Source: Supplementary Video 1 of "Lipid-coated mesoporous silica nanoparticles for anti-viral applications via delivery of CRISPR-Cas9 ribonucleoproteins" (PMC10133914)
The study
The authors use lipid-coated mesoporous silica nanoparticles (LC-MSN) to carry Cas9 protein with guide RNA into cells, targeting NPC1, the host entry receptor for Ebola virus.

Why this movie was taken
It is the time course of the infection test. Human A549 cells were treated for 3 days, replated, then given VSV-EBOV-GFP, a replication-competent pseudovirus that mimics Ebola entry and expresses GFP. Green: GFP from the virus. Blue: DAPI, nuclei. Twelve panels. Columns, left to right: CRISPRMax (commercial lipofection reagent) with AAVS1 guide, CRISPRMax with NPC1 guide, LC-MSN with AAVS1 guide, LC-MSN with NPC1 guide. AAVS1 is a control target not expected to affect infection. Rows: control (presumably no virus), MOI 0.02, MOI 0.1 (virus dose per cell). Imaged hourly for 48 h, starting 10 h after infection; the small red number (1 to 47) is probably the hourly time point. No scale bar.

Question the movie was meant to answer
Does the GFP signal over time differ between NPC1-targeted and AAVS1-targeted cells, for each delivery method and virus dose?

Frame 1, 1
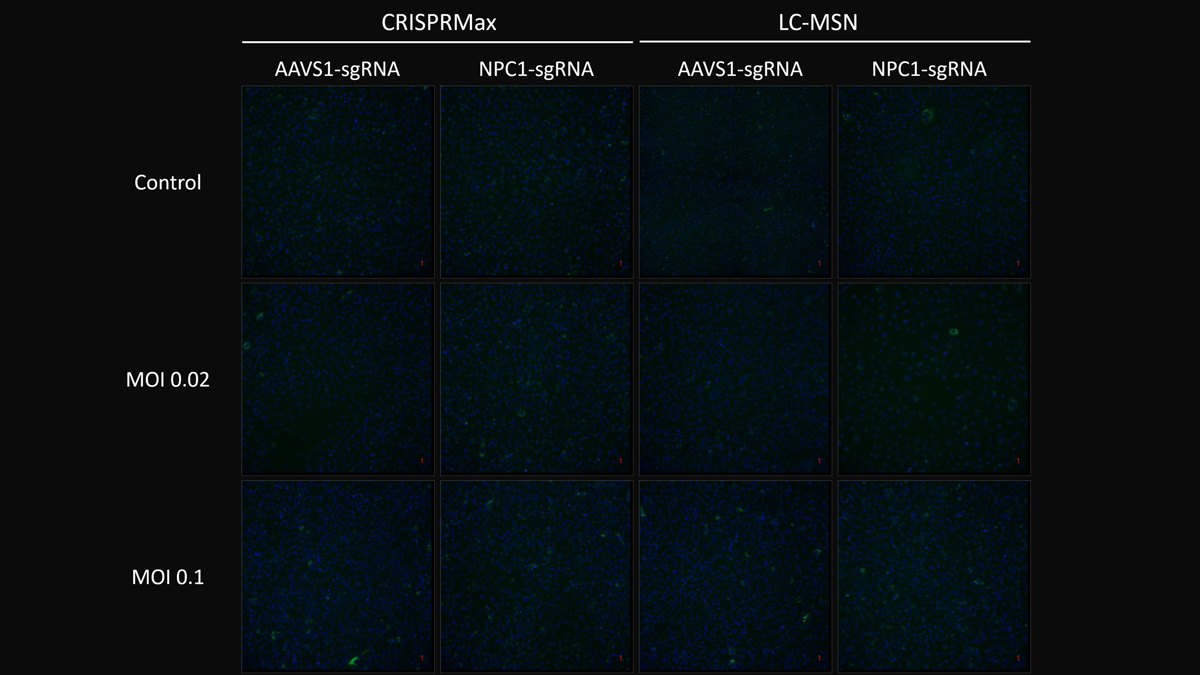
These A549 cells, from human lung epithelium, are at the start of a test of whether losing one endosomal protein stops a virus from spreading. The virus carries Ebola glycoprotein on a VSV core. From work on Ebola entry, cells engulf such particles, endosomal cathepsins trim the glycoprotein, and the trimmed form must bind NPC1 in late endosomes before the membranes fuse (PMC7844541). The VSV polymerase then transcribes the genome in the cytoplasm, GFP included, so GFP reports viral gene expression after entry. Progeny need NPC1 again in each new cell, so Cas9 cuts that disable the gene should limit both first infections and later rounds; unedited cells would remain permissive.

About 10 h after infection, most cells express little or no detectable GFP. Scattered brighter cells are clearest at MOI 0.1, in both AAVS1 and NPC1 wells, and are probably first-round infections. The uninfected controls also have faint signal and a few bright objects, probably autofluorescence or debris, so isolated spots at MOI 0.02 are ambiguous. No guide effect is evident yet. The monolayers are not equally dense: LC-MSN/NPC1 at MOI 0.02 has only about half as many nuclei as most wells, and CRISPRMax/AAVS1 at that dose has a bare patch. Fewer neighbours could itself slow spread there. The uninfected LC-MSN/AAVS1 well seems to show a wider field, so its density cannot be compared.

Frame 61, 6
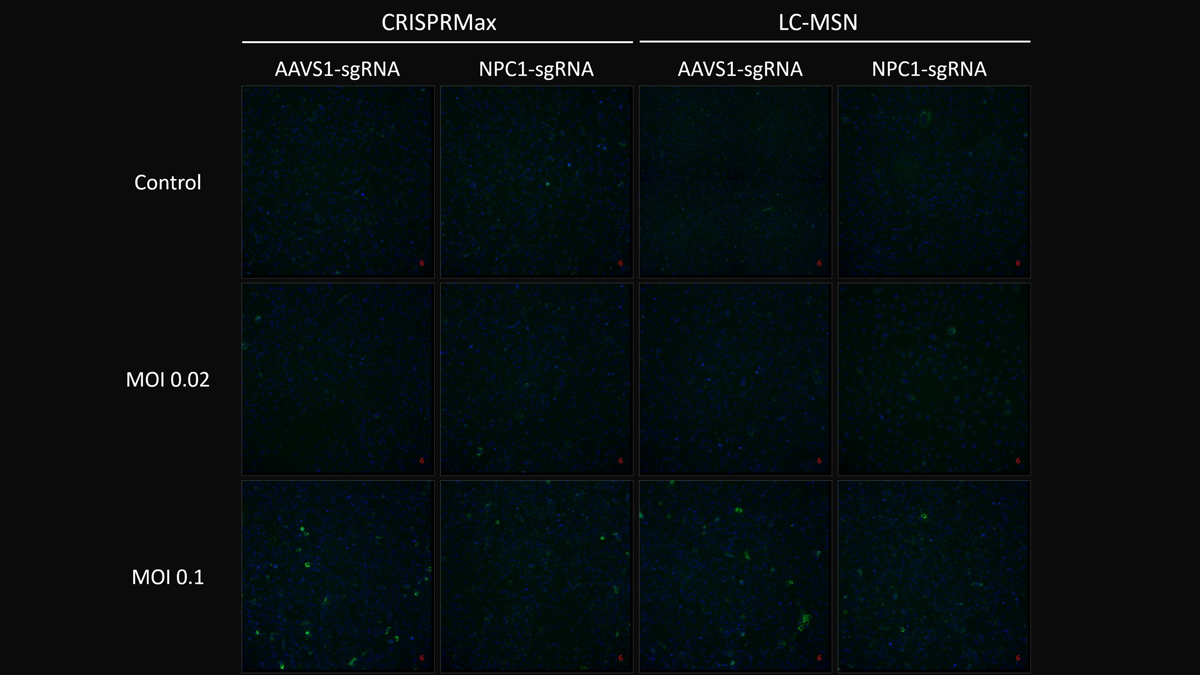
At MOI 0.1, infected cells are accumulating GFP as the viral polymerase makes more mRNA, and a gap between guides is beginning to show. Over about five hours, both AAVS1 wells gain scattered bright cells, while the NPC1 wells show fewer and mostly dimmer ones with either carrier. That fits fewer cells having enough NPC1 for fusion, although some NPC1-treated cells clearly express GFP, probably because they escaped editing or kept residual protein. With one field per condition, the difference is still provisional.

Most new positives are isolated, so they could be late-appearing first infections or early second-round ones. The tight group that brightens in LC-MSN/AAVS1 may be local spread, but neighbours infected together would look similar.

MOI 0.02 wells show no clear rise, so too few cells are infected to compare guides. Nuclear DAPI fades in most wells, including controls, so bleaching is likelier than virus-induced cell loss. A bright spot also appears in an uninfected NPC1 control, so single spots remain weak evidence.

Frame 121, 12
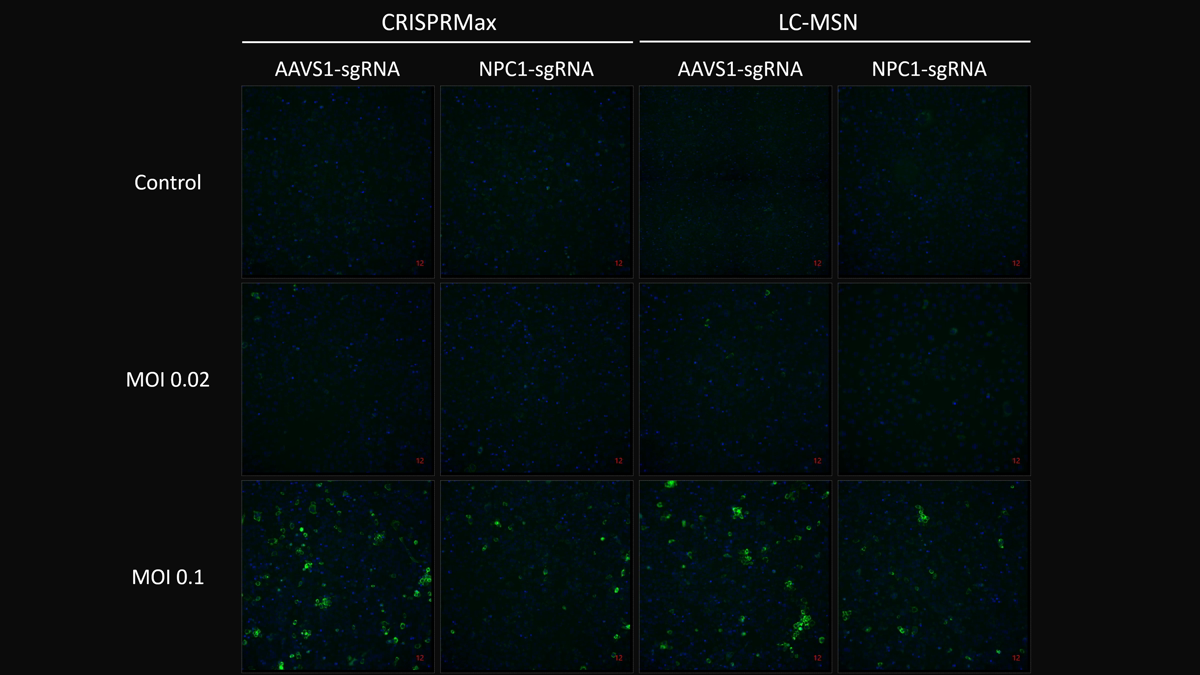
The virus now appears to be spreading from cell to cell at MOI 0.1, most strongly in the AAVS1 wells. About 21 h after infection, cells that stood alone at clock 6 have become centres of GFP-positive groups, and the LC-MSN/AAVS1 cluster has gained bright neighbours. This strengthens the case for local spread: VSV-based viruses bud from the cell surface, so progeny probably reach adjacent cells first. The timing fits, since VSV carrying Ebola glycoprotein yields its first progeny 6 to 9 h after inoculation in Vero cells (PMC7544041). Many isolated cells also brighten, from released virus travelling farther or from slow first infections.

NPC1-treated wells hold far fewer positives with either carrier: GFP covers about 1 to 2% of each field, against 4 to 5% in the AAVS1 wells. They are not static, though. CRISPRMax/NPC1 gains new scattered positives as well as brighter old ones, and one LC-MSN/NPC1 focus enlarges, so some cells probably still have functional receptor.

At MOI 0.02, a few faint cells appear in LC-MSN/AAVS1, and a pair in one corner of CRISPRMax/AAVS1 brightens. These are too few to compare guides. The uninfected controls show no rise, and the bright spot in the NPC1 control fades, arguing against infection there.

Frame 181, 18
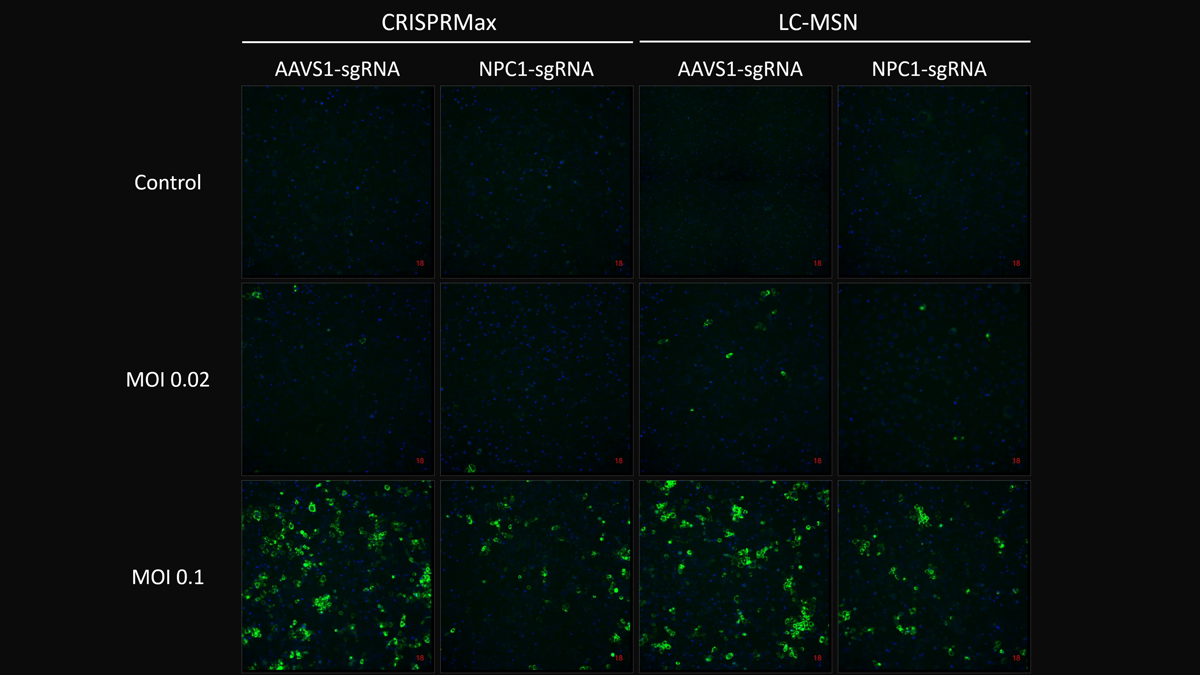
Virus is amplifying through the AAVS1 monolayers at MOI 0.1: by about 27 h after infection, the foci have gained bright neighbours and many are merging. Positives accumulate hour by hour rather than in one wave, as expected when infected cells release progeny at different times and most neighbours still have NPC1.

The NPC1-treated wells lag well behind but are not growing more slowly in relative terms. GFP-positive area roughly triples in all four wells over these six hours, from a base three to four times smaller in CRISPRMax/NPC1 and about half in LC-MSN/NPC1. The gap so far therefore owes more to fewer or later first infections than to weaker spread afterwards. Progeny are probably reaching cells that kept a working NPC1 copy: the upper CRISPRMax/NPC1 group recruits neighbours, and LC-MSN/NPC1 gains small foci.

At MOI 0.02, a handful of persistent positives now stand in LC-MSN/AAVS1, some with a first faint neighbour. CRISPRMax/AAVS1 has its corner group and a few others, LC-MSN/NPC1 a few, and CRISPRMax/NPC1 one cell at the lower edge. Most foci arose far from other positives, suggesting slow first infections or virus from outside the field. Counts remain too low to compare guides. Uninfected controls stay flat.

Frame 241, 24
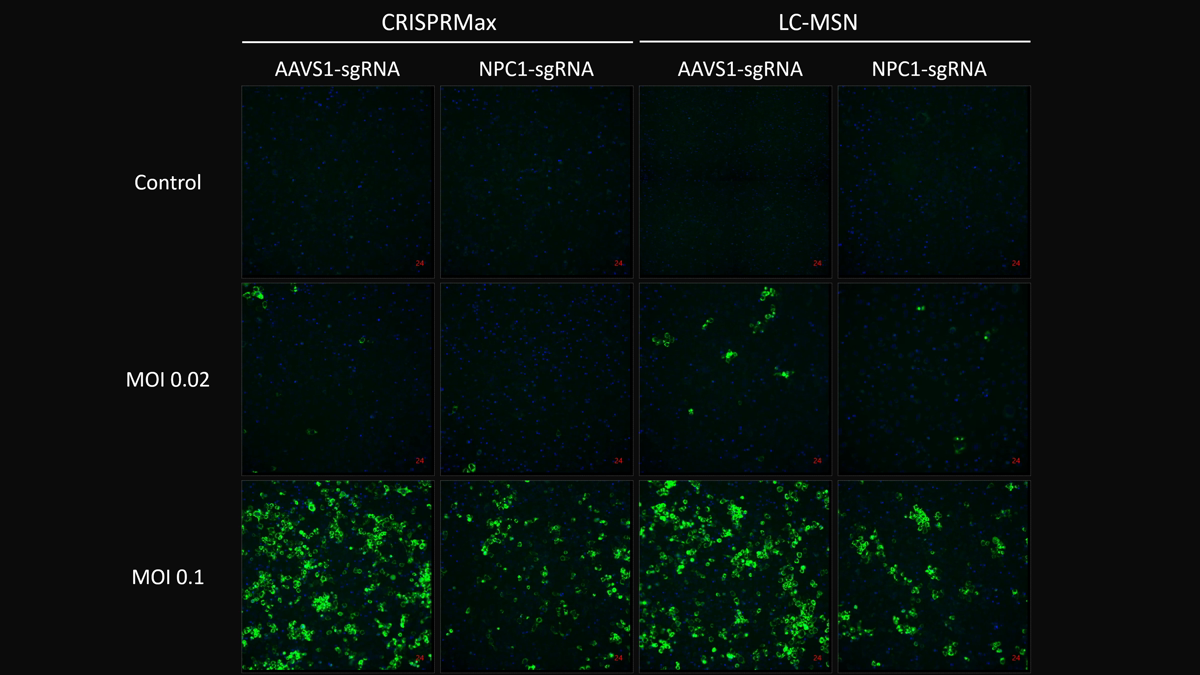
At MOI 0.1, virus has now reached much of both AAVS1 monolayers by about 33 h after infection. New GFP-positive cells fill the spaces between foci as well as their edges, hour by hour, so progeny released into the medium probably now add to neighbour-to-neighbour spread. As uninfected cells run short, the rise here should slow, and any later narrowing of the guide gap would not mean that editing had failed.

The NPC1-treated wells also gain positives, at least doubling their GFP-positive area as the AAVS1 wells do, but they keep large GFP-negative areas and reach about 10% of the field against 26 to 30%. LC-MSN/NPC1 adds cells mainly around existing groups, while CRISPRMax/NPC1 adds more scattered ones, probably cells with residual receptor.

At MOI 0.02, several single cells in LC-MSN/AAVS1 have grown into small clusters, good evidence of local spread, and one CRISPRMax/AAVS1 group enlarges. NPC1 foci are few, although two in LC-MSN/NPC1 gain neighbours, so re-entry there is limited rather than absent, in a well that began with fewer nuclei. CRISPRMax/NPC1 shows many small bright nuclei without GFP. Smaller numbers occur in uninfected wells, so these are probably dying cells not caused by viral spread. Uninfected controls stay flat.

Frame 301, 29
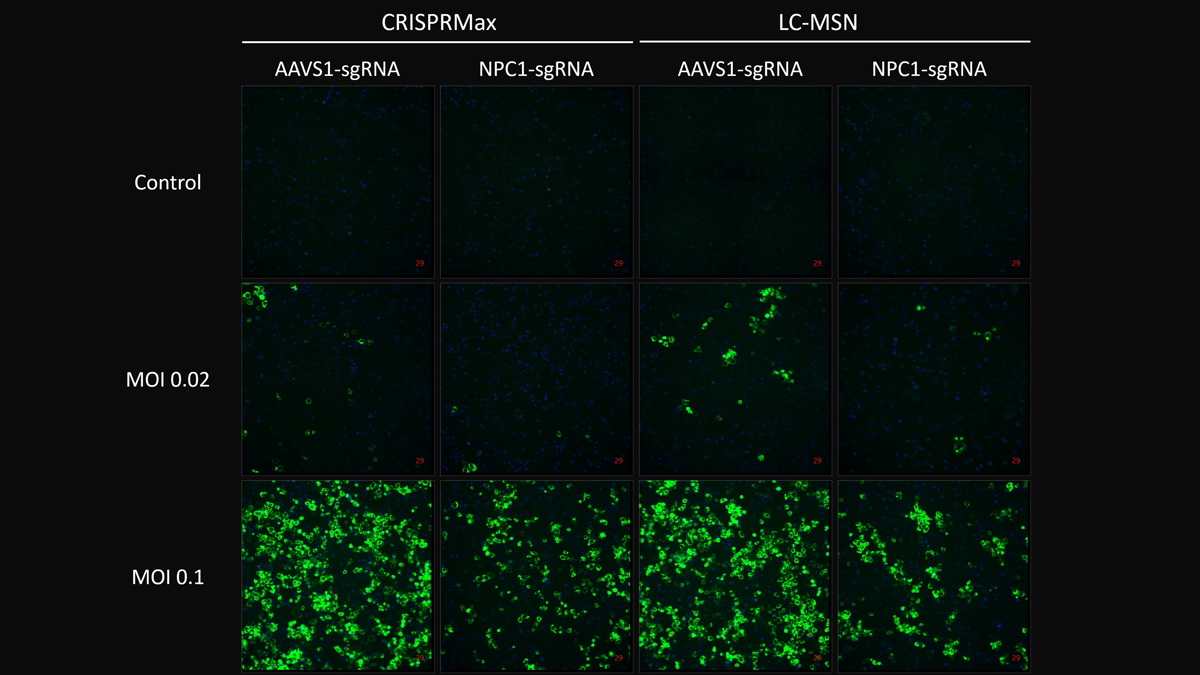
Virus keeps moving through both AAVS1 monolayers at MOI 0.1, where new GFP-positive cells fill many of the remaining gaps by about 38 h after infection. Uninfected cells are probably becoming limiting, although a plateau is not yet clear.

The NPC1-treated wells still hold large GFP-negative areas, but they differ in pattern. CRISPRMax/NPC1 gains many scattered cells across the field, while LC-MSN/NPC1 mostly thickens existing groups and leaves wide spaces between them. More cells with residual receptor in the CRISPRMax well could explain this, as could uneven seeding; one field cannot rank the carriers.

At MOI 0.02, both AAVS1 wells now show new faint cells well away from established foci, and these brighten over successive hours. With infected clusters already present, progeny carried through the medium are a likely source, though slow first infections remain possible. CRISPRMax/NPC1 gains only a few weak cells, and LC-MSN/NPC1 barely expands, so the guide difference is strengthening at this dose. Uninfected controls stay flat.

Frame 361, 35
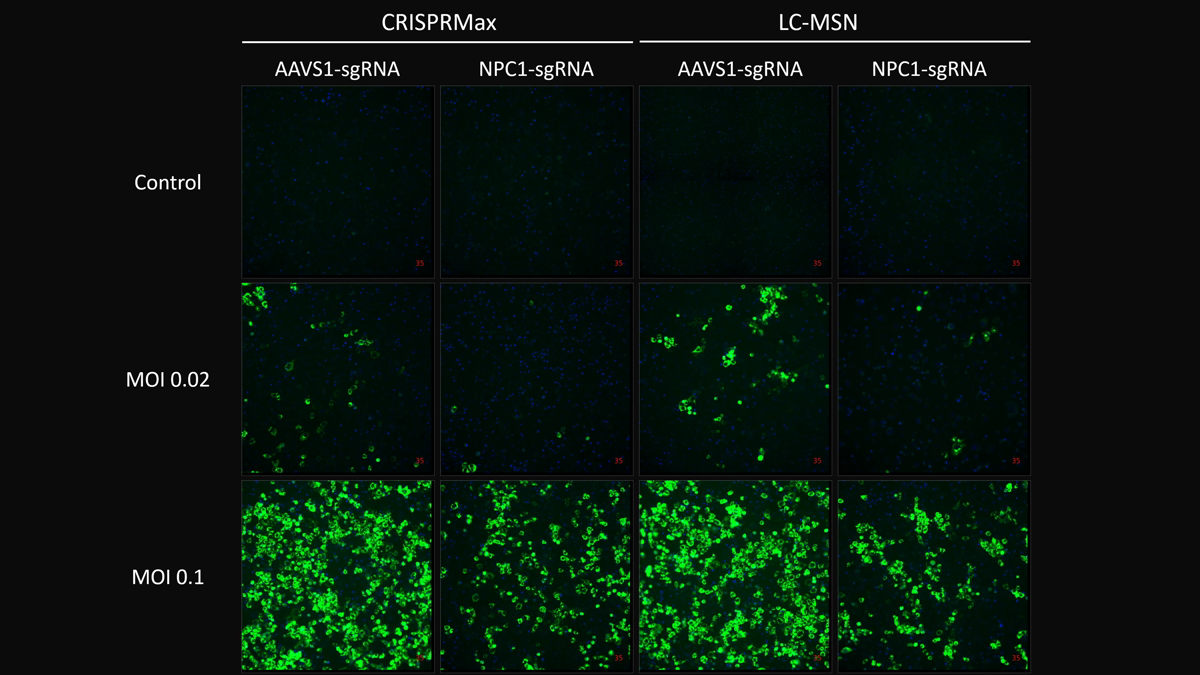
Virus is now amplifying fastest, relative to where it stood, in CRISPRMax/AAVS1 at MOI 0.02: GFP-positive area more than doubles by about 44 h after infection, with many new cells across the lower part of the field. They start faint and brighten over hours, often far from the older cluster, as expected if progeny in the medium are seeding cells with intact NPC1. Some lie inside the patch that was bare at clock 1, so cells have since moved or grown into it. LC-MSN/AAVS1 adds a similar area, but about three quarters of it lies close to existing infected cells, against about half in CRISPRMax/AAVS1. LC-MSN/AAVS1 remains ahead overall, which may reflect when and where the first cells were infected rather than a carrier effect.

At that dose, both NPC1 wells add almost nothing. Their infected cells stay bright but recruit few neighbours, which supports blocked entry rather than weak viral gene expression.

At MOI 0.1, the AAVS1 monolayers keep filling, although GFP-dark gaps several cells wide remain in both. Both NPC1 wells add less area and keep broader GFP-negative spaces, widest in LC-MSN/NPC1. Most positives retain GFP, so cell death is not yet visibly lowering the signal. Uninfected controls stay flat.

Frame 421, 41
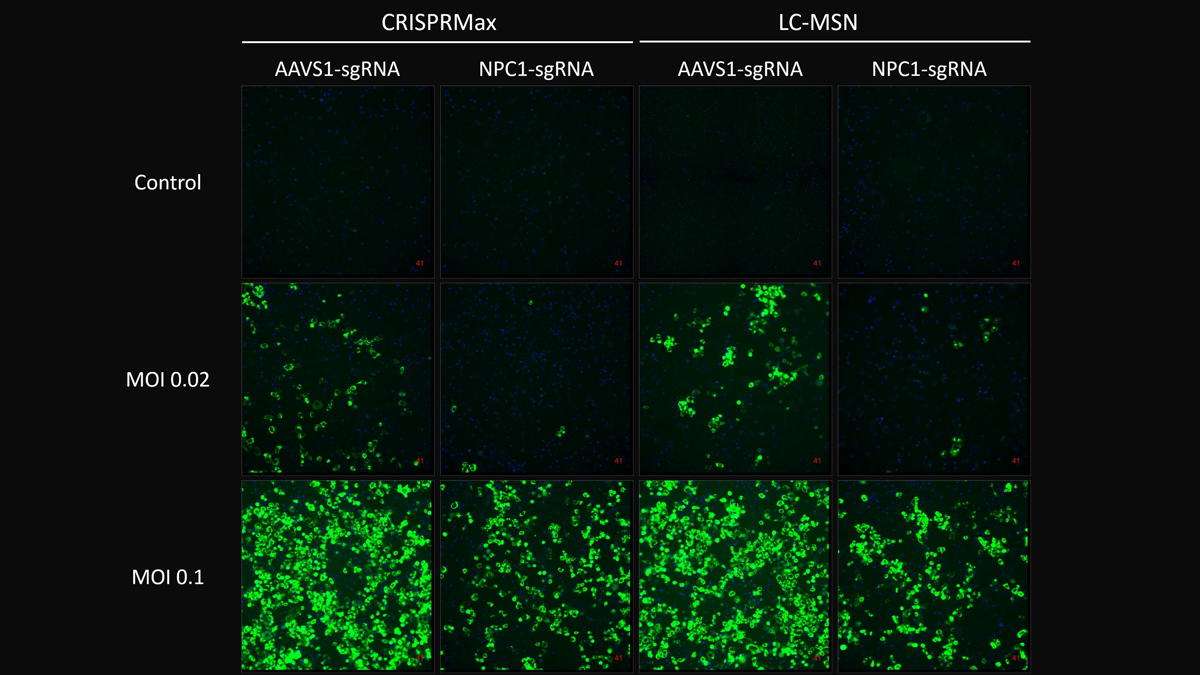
Infection at MOI 0.1 is approaching a plateau in both AAVS1 wells by about 50 h after infection, with GFP over roughly half of each field. Cells that progeny can still enter are probably running short, but not every cell is positive: a central gap in CRISPRMax/AAVS1 and several gaps in LC-MSN/AAVS1 hold nuclei without bright GFP. Those cells may be uninfected, protected or already dying. Both NPC1 wells are still climbing slightly faster, by 15 to 20% in six hours against under 10%, yet wide GFP-negative areas persist beside productive foci, as expected if many of those cells lack the receptor.

At MOI 0.02, virus is still amplifying in CRISPRMax/AAVS1. Faint cells brighten over successive hours and new ones appear across most of the field. LC-MSN/AAVS1 also expands, now with scattered faint cells as well as larger clusters. The NPC1 wells remain nearly static, although one LC-MSN/NPC1 group gains a few cells.

A bright cell in LC-MSN/NPC1 blurs and dims, and a small positive in CRISPRMax/NPC1 disappears. Death or detachment is likely, since VSV usually kills its host, but movement out of focus is possible. Diffuse signal between cells is also rising in all AAVS1 wells, from GFP leaking out of damaged cells or from out-of-focus light. Uninfected controls stay flat.

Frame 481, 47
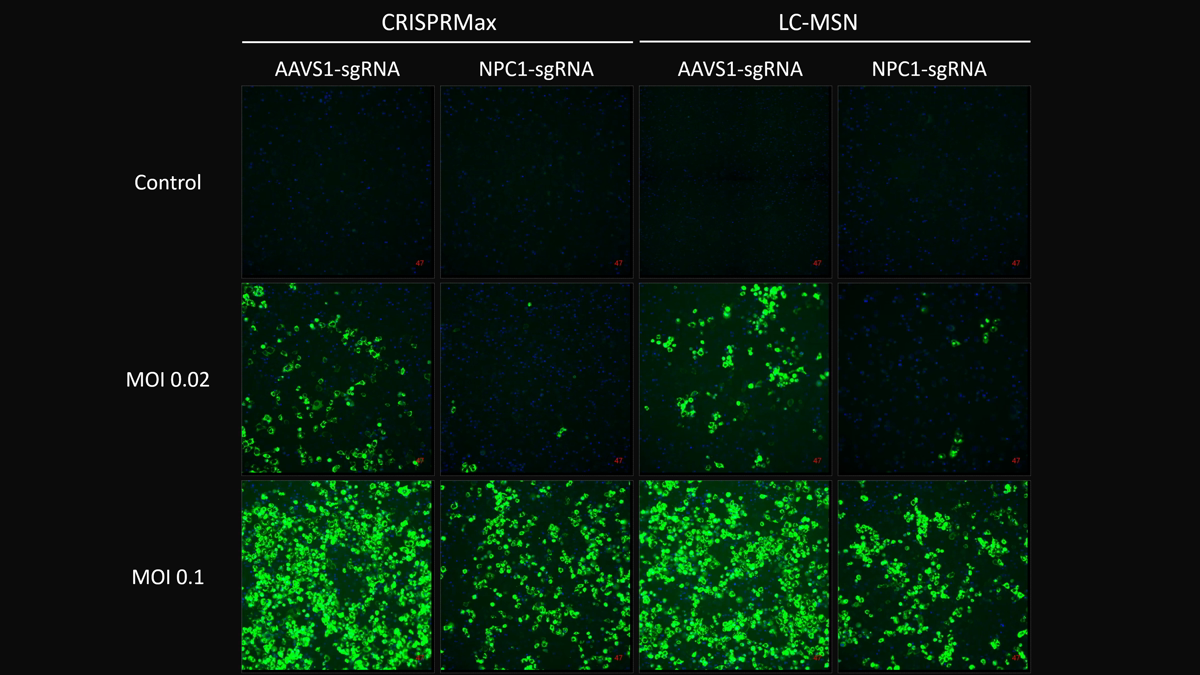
Viral spread has levelled off in the AAVS1 wells at MOI 0.1 by about 56 h after infection: GFP-positive area rises only about 3 to 5% in six hours. GFP-dark gaps containing nuclei remain in both, so the plateau need not mean that every cell is infected. Some cells there look rounder and more compact, probably an early cytopathic effect, though brighter GFP would also fill in their outlines. Most keep their GFP, so widespread lysis is not evident. The diffuse signal between cells has climbed further in all four AAVS1 wells and both NPC1 wells at MOI 0.1, from leaked GFP or out-of-focus light.

At MOI 0.02, virus is still spreading in CRISPRMax/AAVS1, where many new cells appear and GFP-positive area grows by about 60%, bringing it level with LC-MSN/AAVS1. LC-MSN/AAVS1 grows by about 20% and is slowing, with many cells still GFP-negative. Interferon is one untested possibility, since it blocks VSV in A549 cells (PMC3716869).

Both NPC1 wells change little at either dose, and their GFP-negative areas persist beside infected cells. At MOI 0.1 they end with about half the GFP-positive area of the AAVS1 wells. With either carrier, NPC1 targeting therefore limited infection without abolishing it, consistent with incomplete editing. Single fields and uneven starting cell numbers do not allow the carriers to be ranked. Uninfected controls stay flat.

